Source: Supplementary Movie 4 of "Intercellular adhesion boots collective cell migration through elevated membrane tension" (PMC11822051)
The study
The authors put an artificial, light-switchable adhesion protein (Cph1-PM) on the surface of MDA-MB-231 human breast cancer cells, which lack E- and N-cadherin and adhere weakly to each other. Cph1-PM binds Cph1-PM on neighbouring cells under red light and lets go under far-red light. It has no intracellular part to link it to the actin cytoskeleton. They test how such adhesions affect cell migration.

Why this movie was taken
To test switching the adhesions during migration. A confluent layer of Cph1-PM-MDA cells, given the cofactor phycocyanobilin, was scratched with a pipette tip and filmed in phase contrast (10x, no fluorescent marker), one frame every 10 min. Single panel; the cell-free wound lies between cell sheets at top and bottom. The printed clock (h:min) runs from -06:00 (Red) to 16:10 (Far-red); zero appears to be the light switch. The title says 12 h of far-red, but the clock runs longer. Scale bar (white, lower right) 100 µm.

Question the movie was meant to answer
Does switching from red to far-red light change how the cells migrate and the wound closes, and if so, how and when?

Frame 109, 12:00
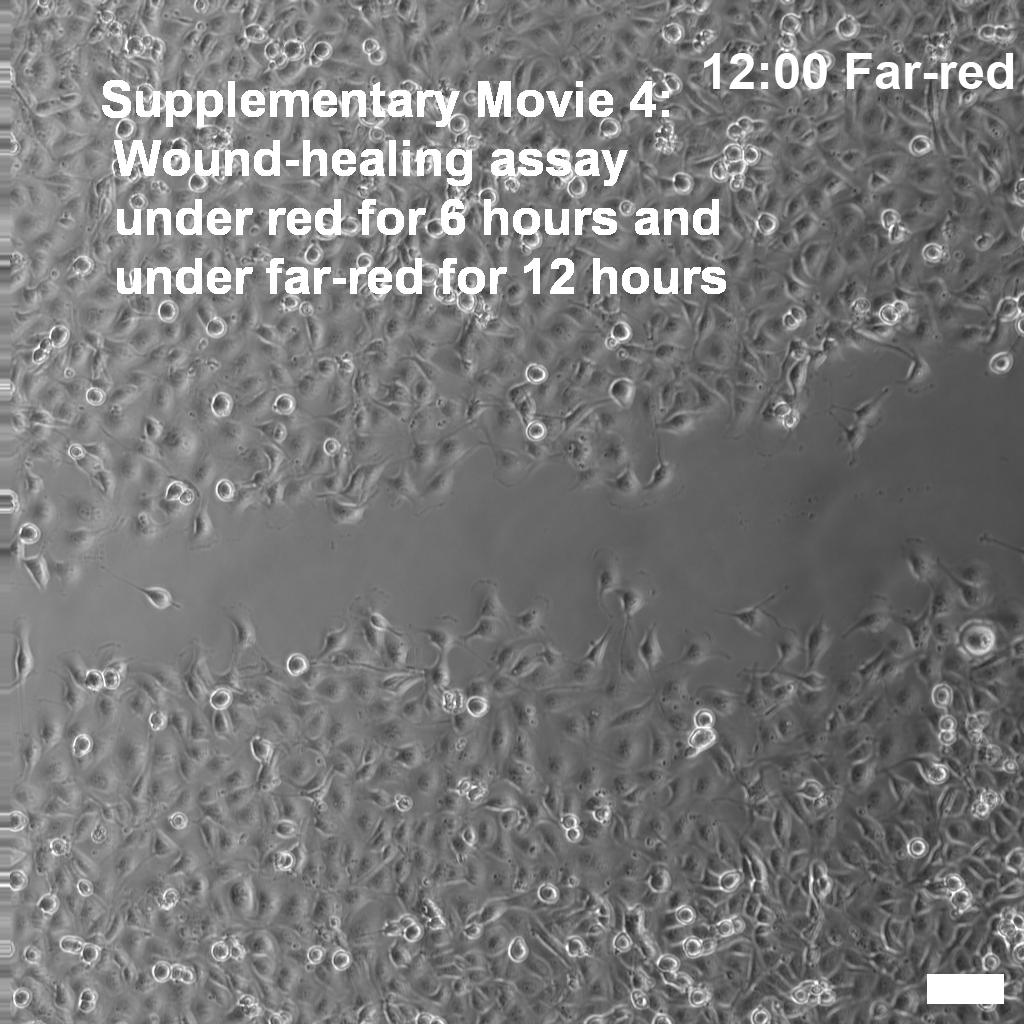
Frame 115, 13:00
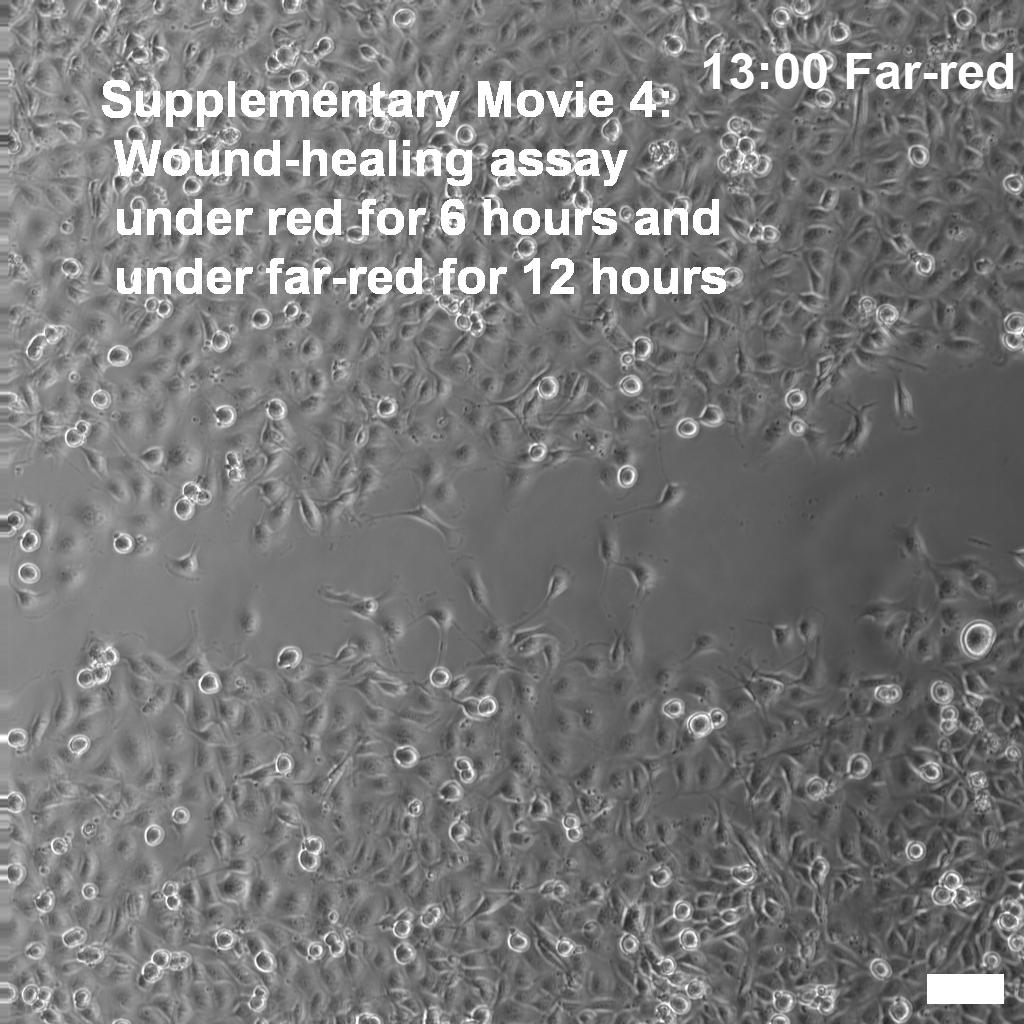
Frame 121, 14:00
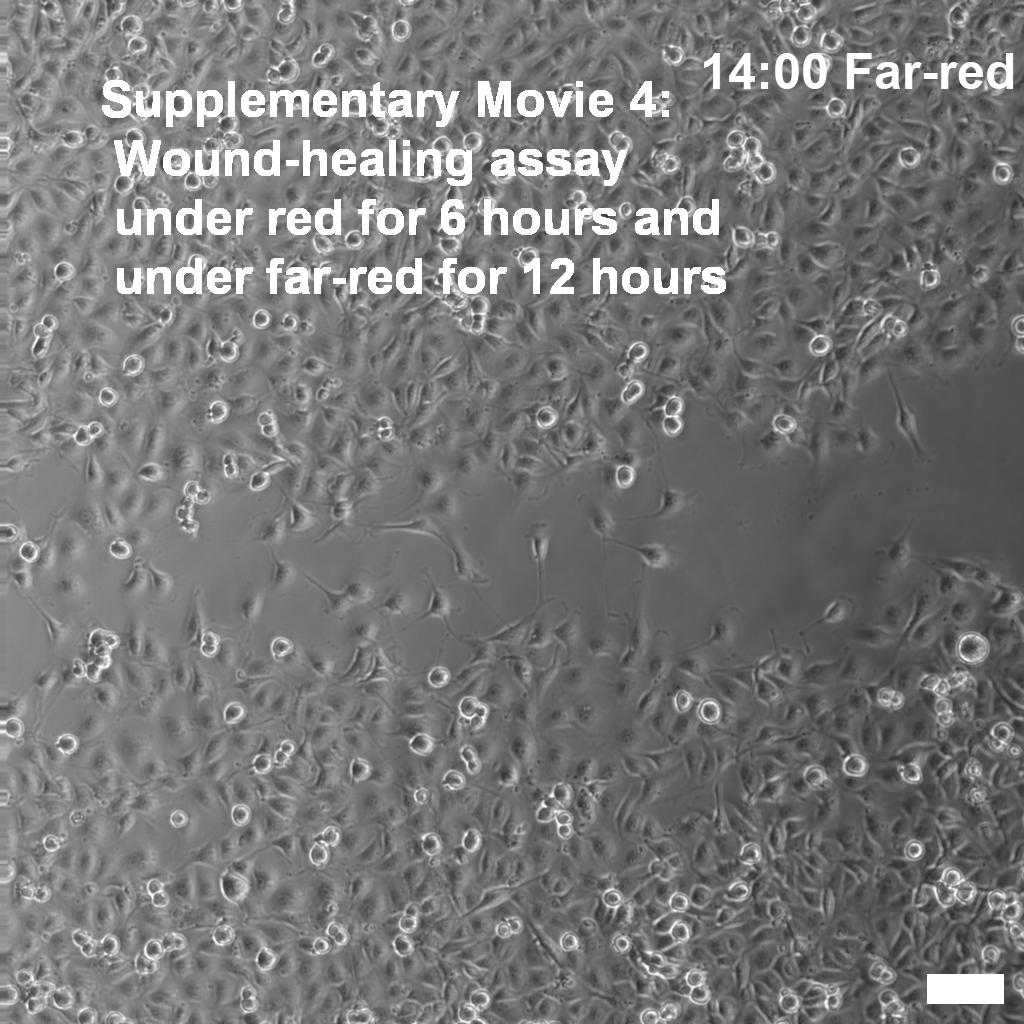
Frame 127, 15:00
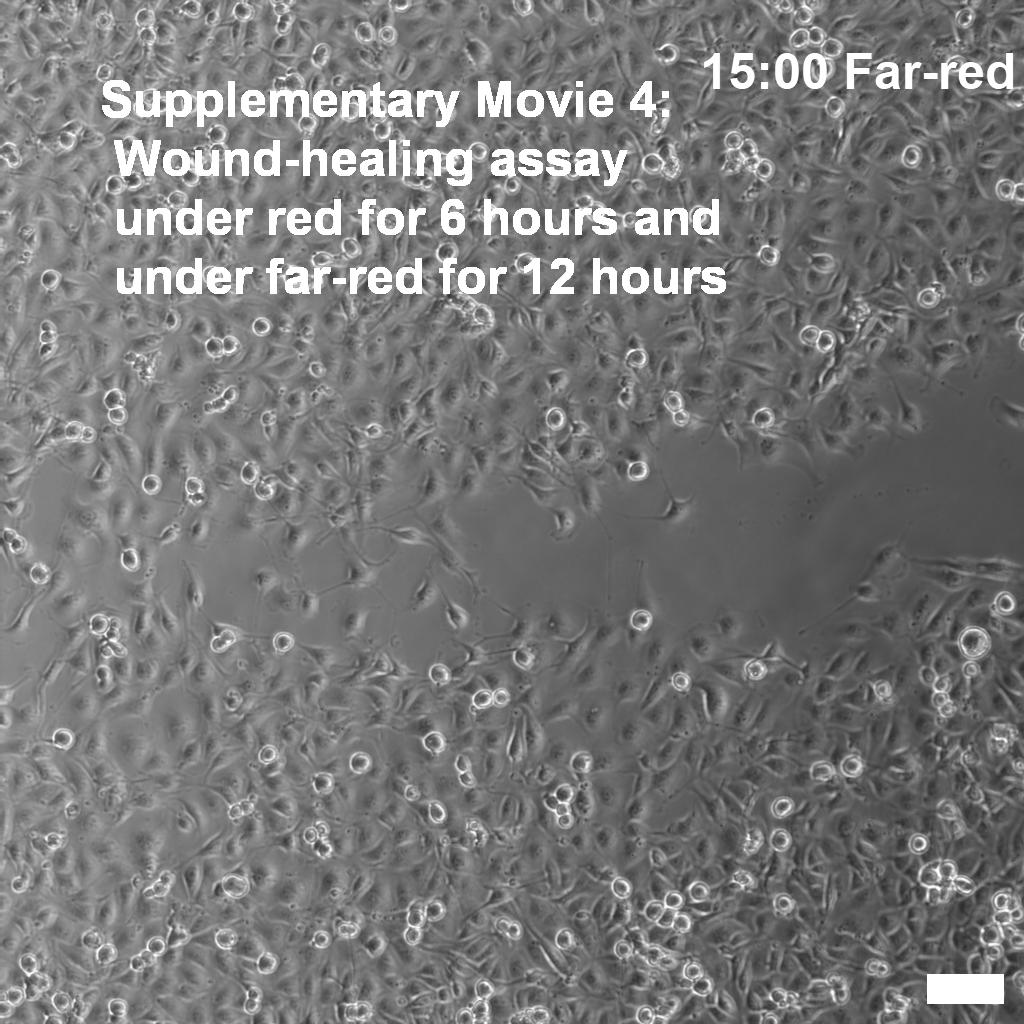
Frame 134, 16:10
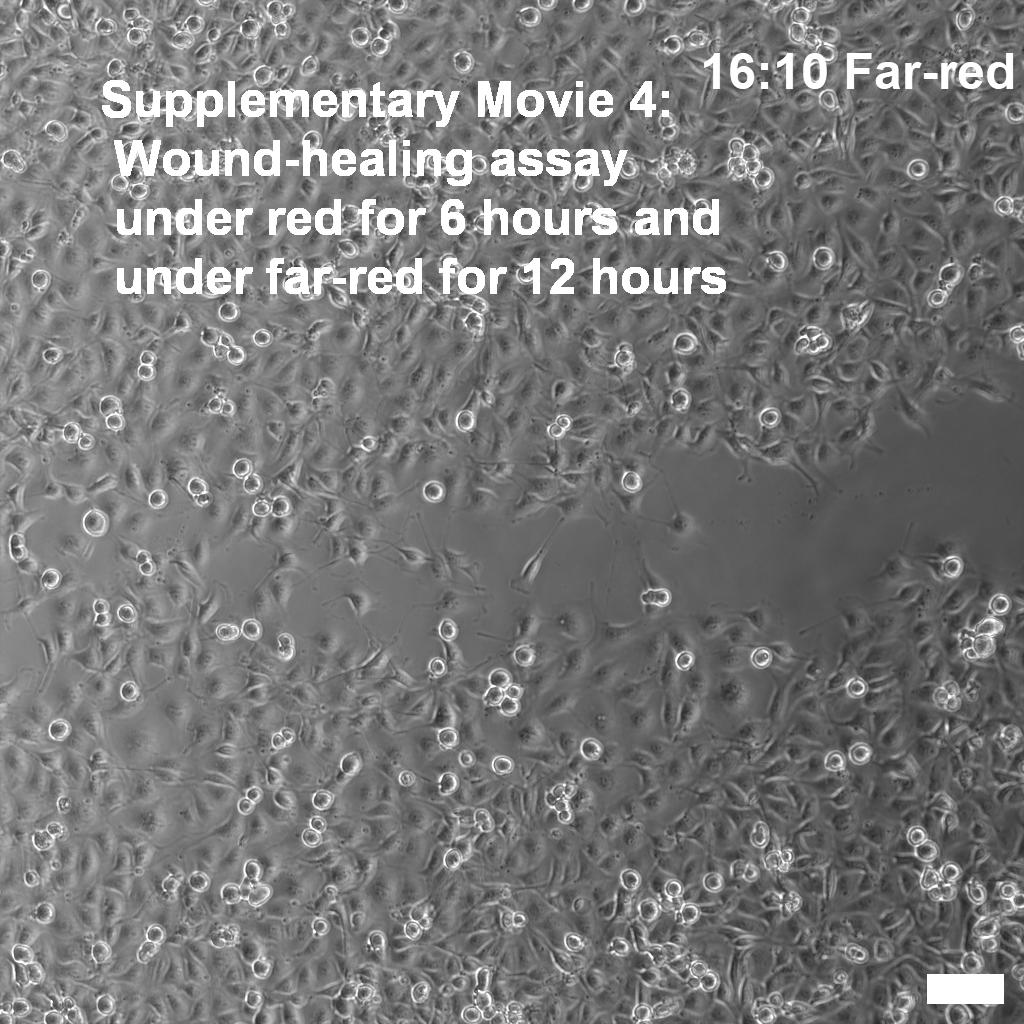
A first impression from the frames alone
Edge cells that round up, probably for mitosis, are hauled tens of micrometres back toward the sheet, reversing their advance. Seen: a pointed upper-edge cell rounds at about 11:10 and moves 40-50 µm back. A lower-edge cell rounds by 12:30 and is about 60 µm inside its sheet by 13:00. A former leader rounds at 14:20, moves about 75 µm back along the line of a thin fibre, mostly in a short burst, and is two-lobed by 16:10. Known: mitotic cells lose most focal adhesions but keep retraction fibres. Inference: a stored elastic load in tails or tethers is released when grip is lost, so division at a tethered edge would return daughters to the sheet and subtract from closure. Because it happens under far-red, the tether need not be Cph1-PM. Retraction fibres normally hold a rounding cell near its interphase footprint, so moves of several cell diameters are notable.

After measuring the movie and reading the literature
Some front cells spring backward when rounding up
In two movies of a closing scratch wound, 10 of about 42 breast-cancer cells that rounded up at the wound edge were displaced roughly 45-90 µm, mainly back toward the cell sheet, within 30-70 minutes, while about half barely moved back at all; what pulls them was not tested.

What is missing comes first. The cause needs tail cutting, a chromatin marker, faster imaging and a Cph1-negative control; none is available here. What follows is a description of movement, with a mechanism inferred.

At a scratch edge, MDA-MB-231 leaders crawl into the gap trailing long tails. The first reader saw three edge cells round up and go back toward their sheet. All three are there, moving 55, 89 and 86 µm from the last spread frame within 40-70 minutes. Of about 42 rounding events that I could read at the edges in this movie and Movie 5, 21 moved back by about 13 µm or more, one moved forward and 20 did neither (read by eye and unblinded). Ten moved over 40 µm: seven here and three in Movie 5. So the behaviour is real and repeats, but belongs to a minority.

The clearest case is a leader on a thin straight tail at frame 109. Ten minutes later it is a ball 54 µm back, within 1.4 degrees of the tail's line. Only one other tail was measured, at 0.1 degrees; both were picked for clarity. A cell in Movie 5 is seen to round a bend in its tail.

Drift does not explain this, because rounded cells deeper in the sheet are carried forward by 6-10 µm while edge ones average -3 µm (p=0.001). The same test cuts the other way too: that edge mean is not different from zero, tracks moving over 15 µm were almost equally backward and forward, and the Movie 5 contrast was p=0.07. It starts after rounding, drops the fastest steps and includes debris, but it gives no automatic proof of a backward majority.

The scored events here fall under far-red and those in Movie 5 under red, so neither light state is required. Rates were not compared.

The likeliest reading is that front grip goes first and the body is drawn to the anchor left, usually the tail. Five of the ten large movers are later two-lobed, which suggests mitosis; cell 2 never visibly divides. Cell 3 went toward one process and then along another line as a neighbour shortened, so more than one anchor acted. Elastic recoil, active contraction and shrinkage within the old footprint remain undecided, and any loss of wound closure was not measured.

The paper's figure of this experiment plots closure rate and correlation length only, and its searched text does not mention the behaviour. The nearest paper opened shows retraction fibres holding a footprint memory that Ras breaks. What remains new is the size and direction of the move at a wound edge: a new case of a known kind.

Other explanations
Ordinary retraction within the cell's own long footprint, to its anchored tail end: about 50%, overlapping with the best reading. For: the main f109 cell ends within its former tail's reach. Against: Movie 5 f42-46 ends sideways within the sheet. Footprints were not segmented, so this is undecided.
Pull by a neighbour: about 20% overall, about 50% for cell 3, where the lower cell shortens in f124-126.
Cph1-PM tether needed: about 5%. Scored main-movie events are under far-red and Movie 5 events under red; rates by light were not compared.
Sheet or stage drift or flow: under 3% for the large moves; neighbours stay or advance and the two edges move opposite ways.
Dying or detaching cells: about 10% for individual cells not seen to divide.
Identity error at 10-min sampling: about 5% for the largest steps.
Selection by an unblinded reader: cannot inflate the 10 large moves much, but could bias the 21 v 1 count of small ones.

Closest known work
Nearest opened: PMC7614879 (passages read), MCF10A cells. Same: mitotic cells stay joined to the substrate by retraction fibres that hold a memory of the interphase footprint; oncogenic Ras breaks fibres through contractility and increases displacement at mitotic exit. Differs: no wound edge, no leaders or long tails, no rearward move of tens of µm. Left as new: the size and mostly rearward direction of the move in a minority of wound-edge cells, in both light conditions.
Not opened, search abstracts only: PMC9106588 (adhesion disassembly at mitotic entry), PMC10104879 (mitotic cells hold less to matrix, more to neighbours), PMC10165398 (rounding after partial adhesion loss), PMC7619237 (interphase shape sets mode of mitosis), PMC4872764 (MDA-MB-231 division shape in 2D and 3D).
Searches for leader mitosis or backward recoil at wound edges gave no direct report; the search covers titles and abstracts only.

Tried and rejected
Drift as the cause: rejected, deeper rounded cells move forward. Far-red needed: rejected, large moves occur under red in Movie 5. Hauling of every rounding edge cell: rejected, 20 of 42 do not move back and 1 moves forward. Automatic proof of a backward majority: failed, edge tracks are near symmetric. Movie 5 automatic contrast: p=0.07. Red phase of the main movie: seven short edge tracks in f1-44, not read by eye, uninformative. Wild-type panel: unscorable. First census script gave no output and was rerun; reruns stopped at f130 and f128. Closure cost: not measured.

